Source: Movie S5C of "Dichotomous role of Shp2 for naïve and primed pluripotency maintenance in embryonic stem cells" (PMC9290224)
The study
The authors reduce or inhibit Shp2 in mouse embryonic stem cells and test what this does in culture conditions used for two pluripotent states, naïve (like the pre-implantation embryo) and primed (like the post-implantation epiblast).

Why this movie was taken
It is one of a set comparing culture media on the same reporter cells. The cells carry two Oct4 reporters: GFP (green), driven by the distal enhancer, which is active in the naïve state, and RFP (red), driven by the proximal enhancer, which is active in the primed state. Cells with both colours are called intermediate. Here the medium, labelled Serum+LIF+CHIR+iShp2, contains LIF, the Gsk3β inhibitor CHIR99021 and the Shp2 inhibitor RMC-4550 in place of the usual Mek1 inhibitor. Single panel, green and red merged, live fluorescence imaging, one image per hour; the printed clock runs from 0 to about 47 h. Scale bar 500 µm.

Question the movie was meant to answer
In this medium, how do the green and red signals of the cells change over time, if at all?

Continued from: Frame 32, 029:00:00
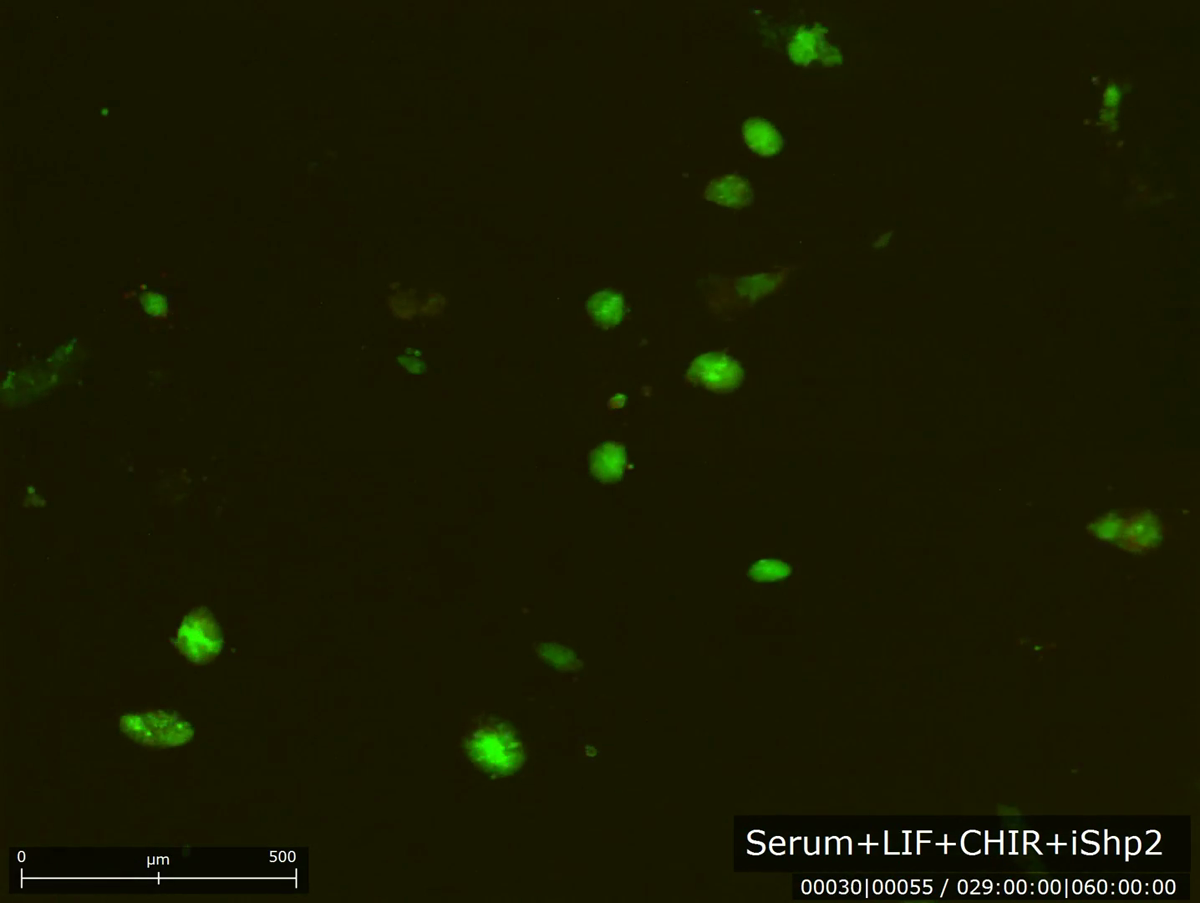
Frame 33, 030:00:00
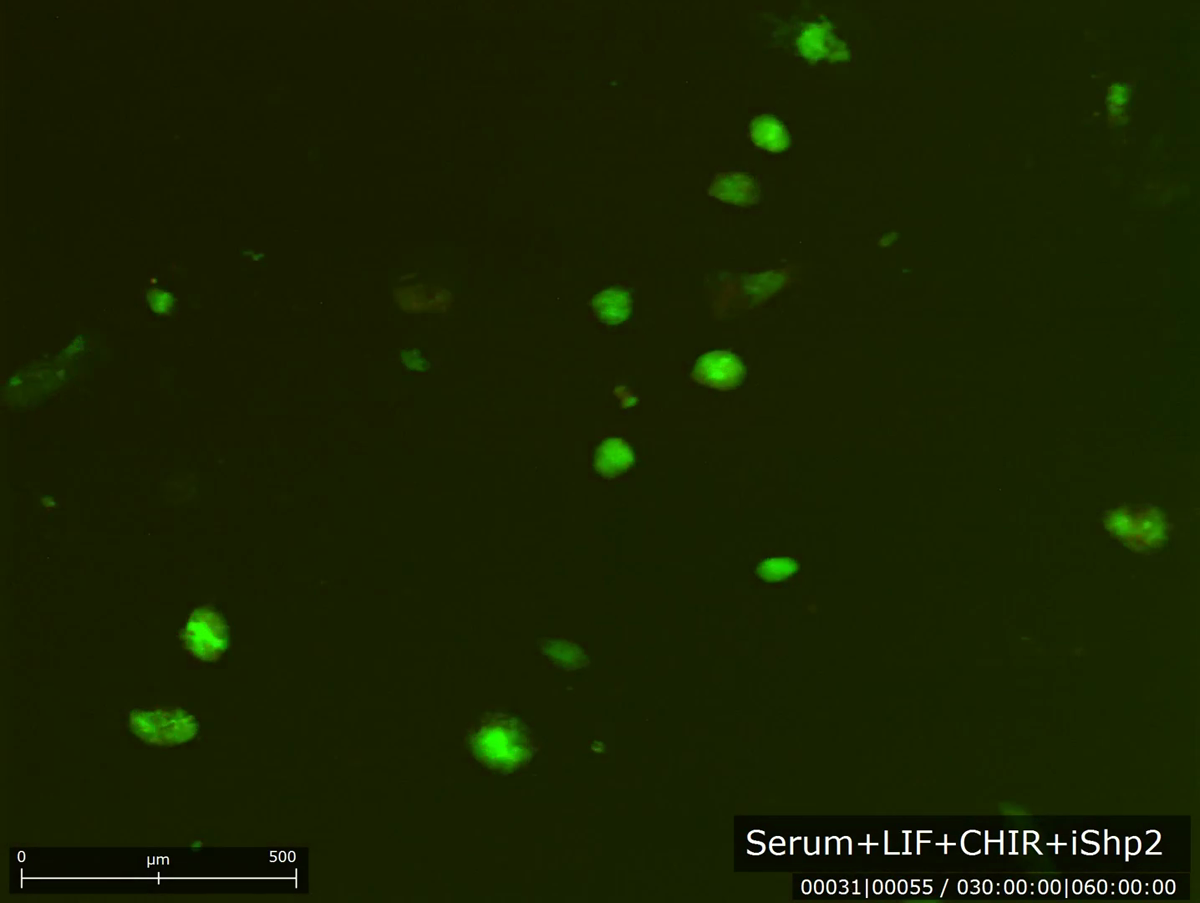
The attached colonies keep their enhancer balance, while loose, probably dead material around them is suddenly cleared. The specks beside the central colony, on the small GFP-positive colony left of centre and around the upper-right intermediate colony vanish together, and a few specks appear elsewhere. Nearly all colonies also shift by the same small amount, so the plate was probably handled, perhaps for a medium change; this is not migration. The green rise between cells is likewise not GFP induction.

This supports the view that many specks were shed, unattached fragments, whereas the compact colonies hold to the substrate and to each other. The upper-right colony retains a small body with GFP and some RFP, so my earlier reading that it was dying was too sweeping: part of it survives for now.

The large intermediate colony has drawn in its pointed end but keeps RFP between its GFP-rich lobes. Just above the central colony, a small mixed body has loosened into RFP-bearing and GFP-bearing parts, probably failing cells separating.

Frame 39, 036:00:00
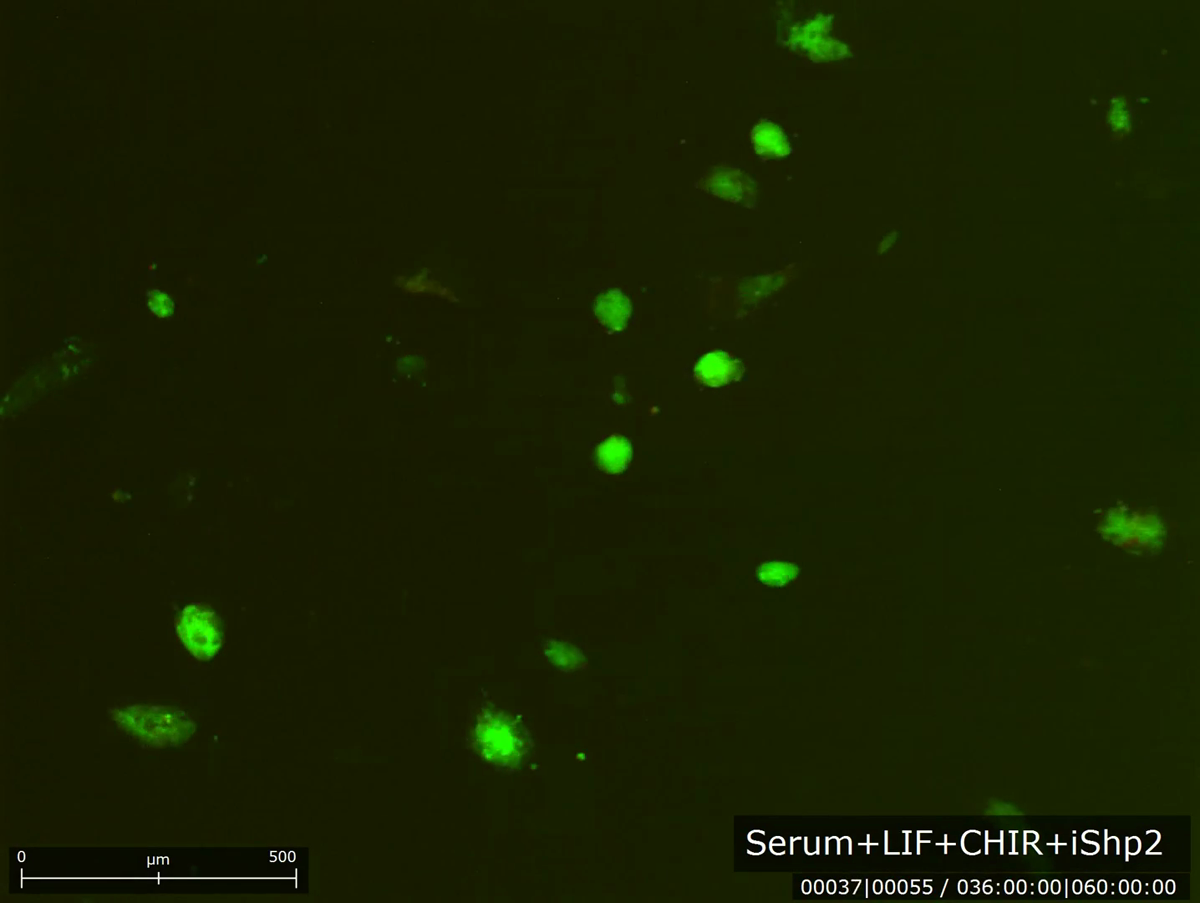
Distal-enhancer GFP increasingly dominates the surviving colonies, while cell loss continues among GFP-positive cells. The small GFP-positive colony left of centre tightened by 31 h, became two-lobed by 32 h, then broke into bright specks around a dim remnant by 33–34 h, more like apoptotic fragmentation with leakage of GFP than division. The remnant is round again and still attached, so some cells may survive. RFP was scarcely detectable in this colony from the start, so its partial collapse lowers naïve-reporter signal and runs against the general trend.

The RFP-leaning colony left of centre has narrowed to a thin spindle, and the flat colony right of centre has lost most of its RFP-bearing part. The bottom colony keeps its GFP core, but its RFP rim is no longer evident and its edge sheds specks from about 34 h, so peripheral loss may explain some of the shift there. In the large intermediate colony GFP now spans the RFP gap, through switching or rearrangement, yet RFP patches remain.

The lower-left colony still carries dim spots inside its bright GFP. Low-GFP patches have appeared and moved within it since about 12 h, so these could be low-GFP cells, dying cells or small cavities.

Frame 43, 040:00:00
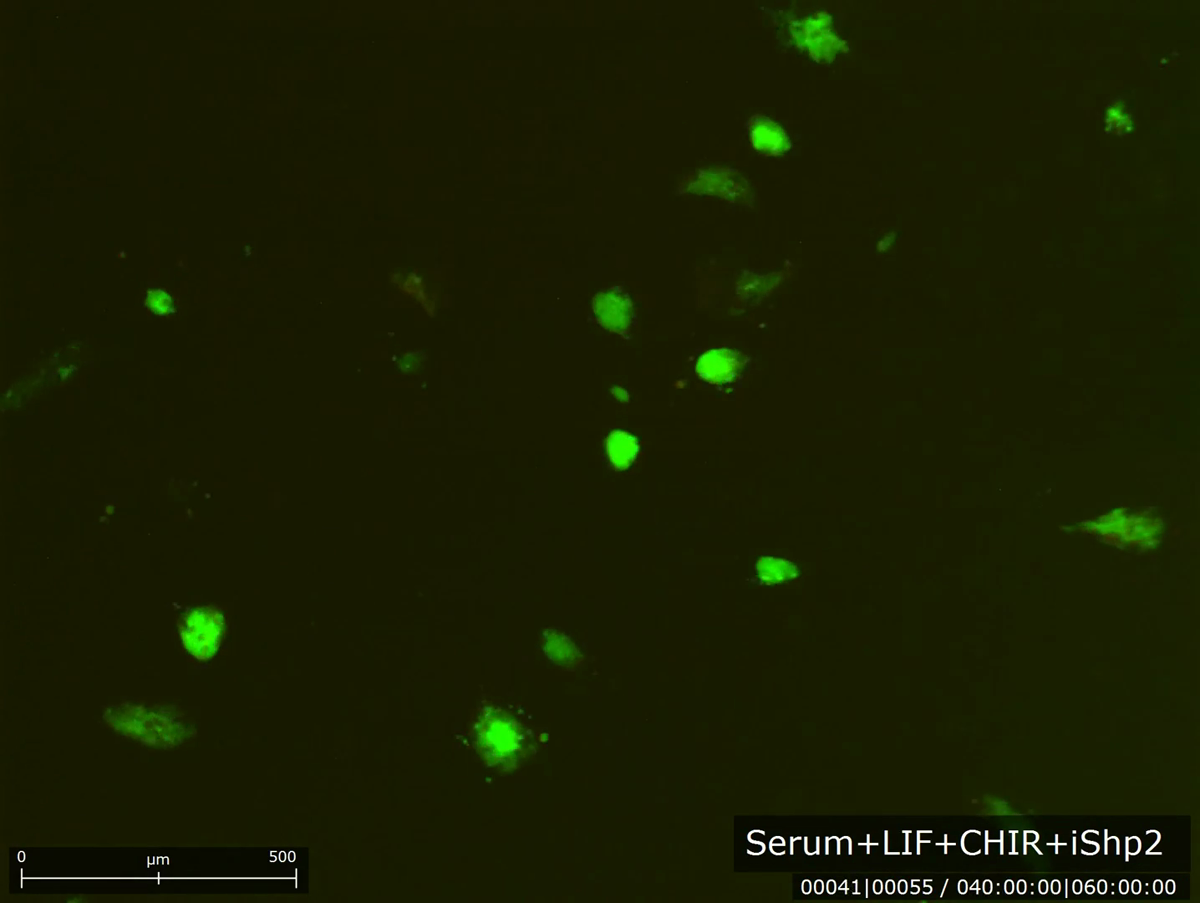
The surviving colonies keep strong distal-enhancer GFP while they go on changing shape and shedding material. By 39 h the large intermediate colony near the right edge has drawn out a tapered process, probably by actin protrusion and adhesion to the substrate. Its RFP is now confined to a faint patch along the lower side. Since 36 h its summed RFP has dropped by about a quarter while its summed GFP has risen, so rearrangement hiding RFP-bearing cells is unlikely to be the whole story; declining proximal-enhancer output or loss of those cells fits better.

The bottom colony casts off more GFP-positive specks, and the bright colony right of centre begins shedding a few below it, so loss still affects naïve-reporter cells. The upper-right remnant has become a beaded cluster, again suggesting death.

The small GFP-bearing body above the central colony instead gathers into a smooth spindle, so I was too quick to call it failing. The lower-left colony's dim interior spots partly fill in, arguing against a stable cavity. RFP persists faintly in the thin colony left of centre.

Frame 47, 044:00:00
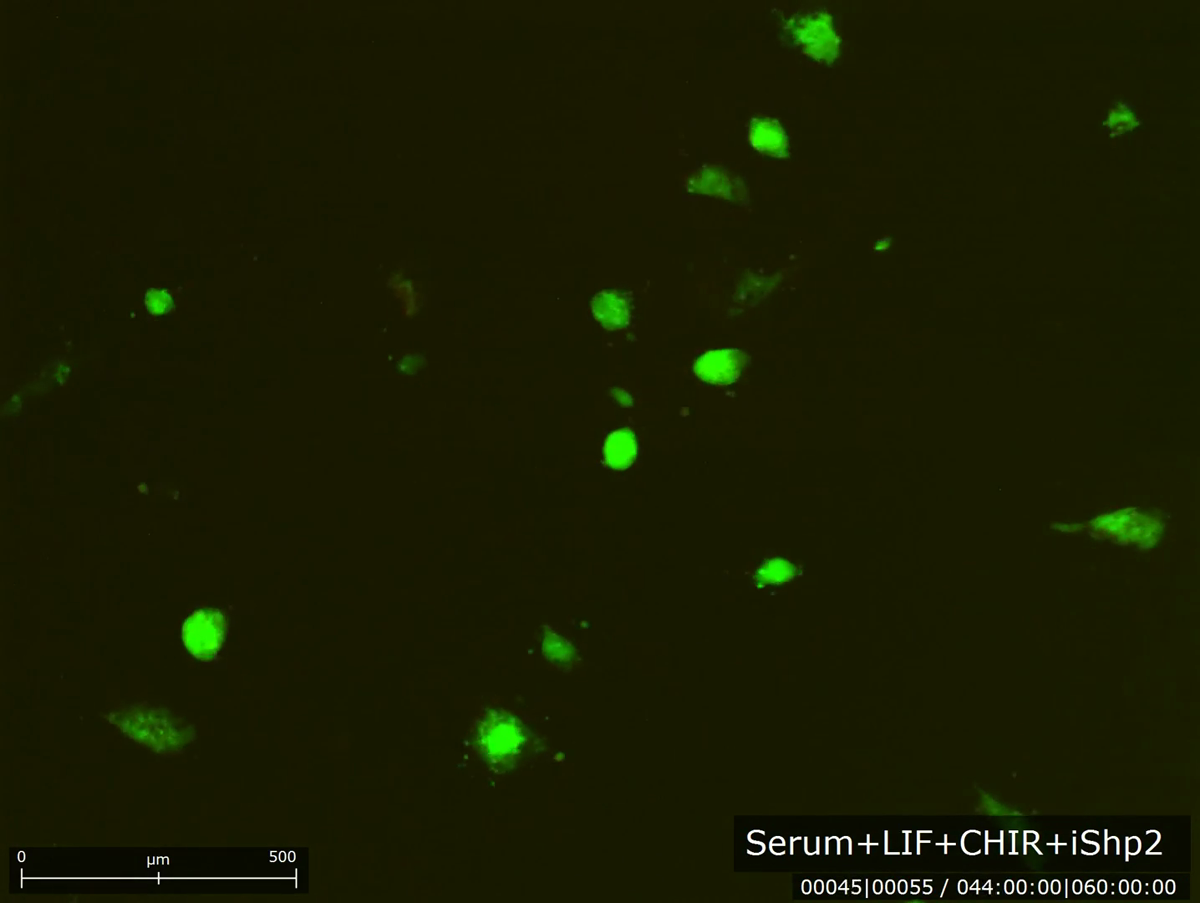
The brightest surviving colonies are tightening around distal-enhancer GFP, while flatter ones thin out or shed. The lower-left colony has filled in most of its dim interior spots and become a smooth oval. The spots may have closed as cells drew together, or their low-GFP cells may have raised GFP; about a quarter of the colony is now at the brightness limit of the display, which can also hide remaining differences. The GFP-positive colony right of centre contracted between 41 and 42 h and now carries small bright beads at its margin. That could be compaction with extrusion of dying cells, or early blebbing of a failing colony.

The large intermediate colony no longer shows clear RFP, and its process has thinned until the tip looks almost separate, perhaps a trailing cell. Whether its RFP-bearing cells switched or died remains unresolved.

The thin colony left of centre goes the other way: its GFP fades while faint RFP remains, so not every surviving group becomes naïve-like, though this one may be failing. The dim left-edge group is breaking apart.

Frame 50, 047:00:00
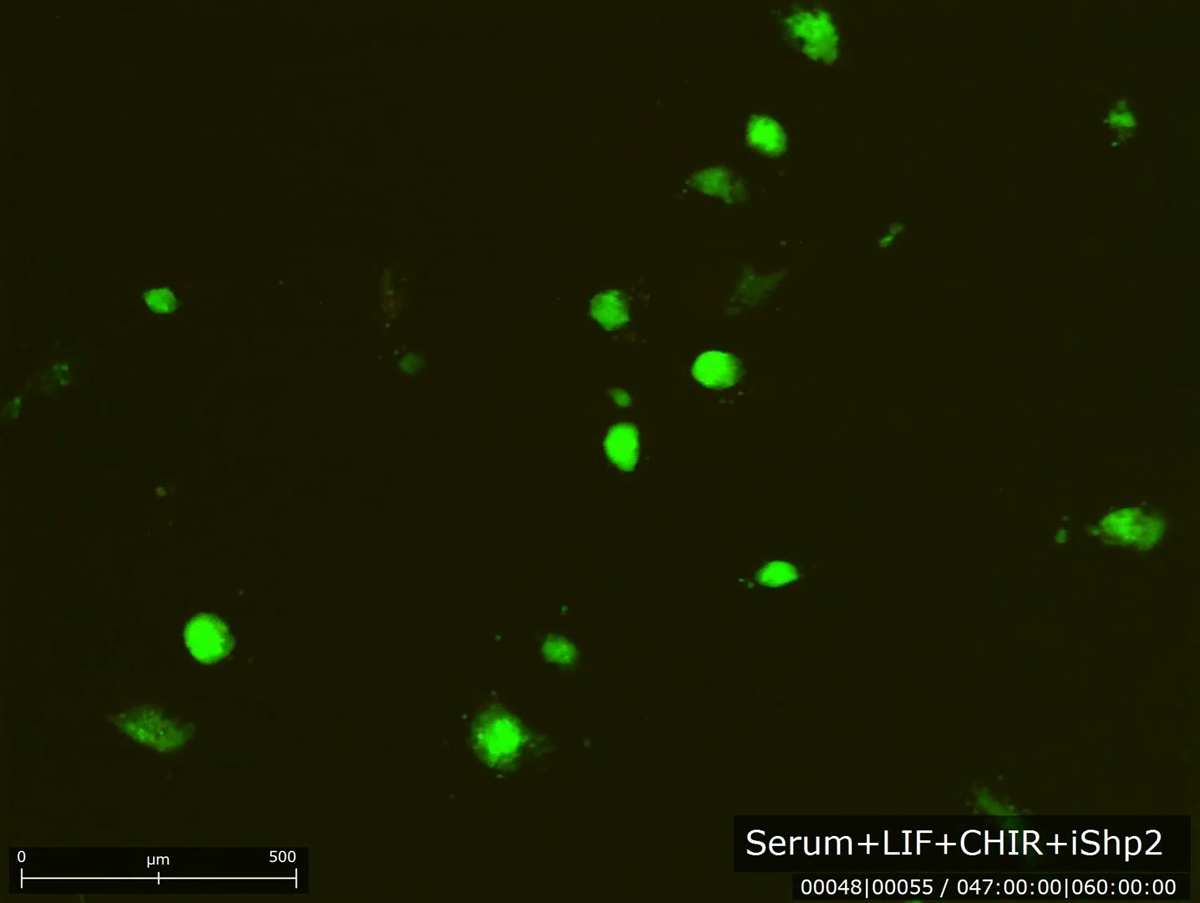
The compact colonies keep strong distal-enhancer GFP while poorly attached cells separate from them. The process of the large intermediate colony beads by 45 h and breaks by 46 h, leaving small GFP-positive bodies apart from a blunter colony. This suggests failing cells or a torn process more than the healthy trailing cell I proposed. The colony right of centre has shed its beads and become a smooth oval, favouring extrusion of dying cells over failure of the whole colony. The lower-left colony rounds up and widens slightly, which could reflect growth or reshaping. The remnant of the small colony that fragmented at 33–34 h, left of centre, is still attached as a round GFP-positive body, so not all its cells were lost.

The thin colony left of centre fades further, leaving only a trace of RFP. Across the larger survivors, GFP has about tripled since the start and RFP is down by nearly two fifths, so the RFP-to-GFP ratio is about five times lower. This fits Shp2 inhibition, alongside LIF and CHIR, supporting naïve-enhancer use. Whole groups that disappeared began with much the same reporter ratio as the survivors but were dimmer and smaller, so their loss cannot explain the shift. Switching and replacement of cells within colonies still cannot be separated here, nor can RMC-4550's contribution be isolated.

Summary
Mouse embryonic stem cells hold Oct4 on through a distal (naïve, GFP) or proximal (primed, RFP) enhancer. Known pathway biology predicts that LIF and CHIR support naïve genes while the Shp2 inhibitor dampens Ras–Erk signalling; Shp2-null embryonic stem cells differentiate poorly and show more Stat3 phosphorylation after LIF (PMC3924847). The movie shows reporters, not these pathways.

At 0 h the colonies are mixed: many express GFP with some RFP, and a few lean toward RFP. Over the first 10 h they gather and reshape, probably through adhesion and actomyosin tension, and total RFP in the larger colonies rises by about 40%. From then on GFP climbs steadily and RFP falls. By 26 h GFP has doubled in the survivors and RFP is back near its starting level; by 47 h GFP has tripled and RFP is nearly two fifths below the start. Small, dim or loose groups are lost throughout, including a mostly GFP-positive colony at the upper right that frays from 8–12 h and is nearly gone by 26 h. Several colonies shed small bodies to the end.

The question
RFP first rises, then falls, while GFP rises throughout, so the RFP-to-GFP ratio drops about fivefold and the population moves from mixed or intermediate toward naïve-reporter expression. The comparison of 0, 10, 26 and 47 h shows this best. The change occurs inside persisting colonies: the large intermediate colony loses clear RFP while gaining GFP, whereas the thin colony left of centre fades in both. Groups that disappeared held only about an eighth of the starting RFP and had the same reporter ratio as survivors, so their loss cannot explain the shift. Replacement of cells within colonies could still contribute. GFP reaches the display limit in the brightest colonies, so its rise is a minimum.

The companion movies, one field each, help with cause. In serum plus LIF alone RFP rises more than fourfold, so fading under the light is unlikely to explain its fall here if the imaging was the same. LIF plus 2i gives the same course, with an early RFP rise and then a fall, but stronger: GFP rises about fivefold. In bFGF/Activin, the RFP-to-GFP ratio ends where it began without inhibitor but falls almost fivefold with it, with heavier loss of labelled area. Together these support Shp2 inhibition favouring naïve-enhancer use, less fully than Mek1 inhibition. No LIF plus CHIR movie was compared, so here its share is not isolated.

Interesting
1. Total labelled area grows only about 13% in 47 h, against about 75% in the LIF plus 2i companion movie. Expansion is not absent: the central colony more than doubles its area, but others stay level or shrink and groups are lost. Slow cycling, death or upward growth could each contribute. I am confident about the difference between these two fields, not its cause. EdU labelling, live caspase reporting and nuclear counts in confocal stacks, with and without inhibitor, would separate them.

2. The bottom colony has an RFP rim at 12–26 h, then a bright GFP core with a ragged, shedding edge at 36–47 h. Edge cells may be more primed or die more readily, though a thicker centre also looks brighter. I am moderately sure of the pattern. A constitutive nuclear marker with single-cell tracking would test it.

3. Reporter brightness follows colony shape. At 19 h the lower-left colony and its neighbour are about equally bright; by 47 h the first is round and twice as bright per area, while the second has flattened and dimmed. The neighbour's summed GFP also falls after 26 h, so thickness alone is a poor explanation. Adhesion or tension may influence enhancer use, or that colony may be failing; I am unsure. Thickness-corrected imaging on substrates of different adhesiveness would help.

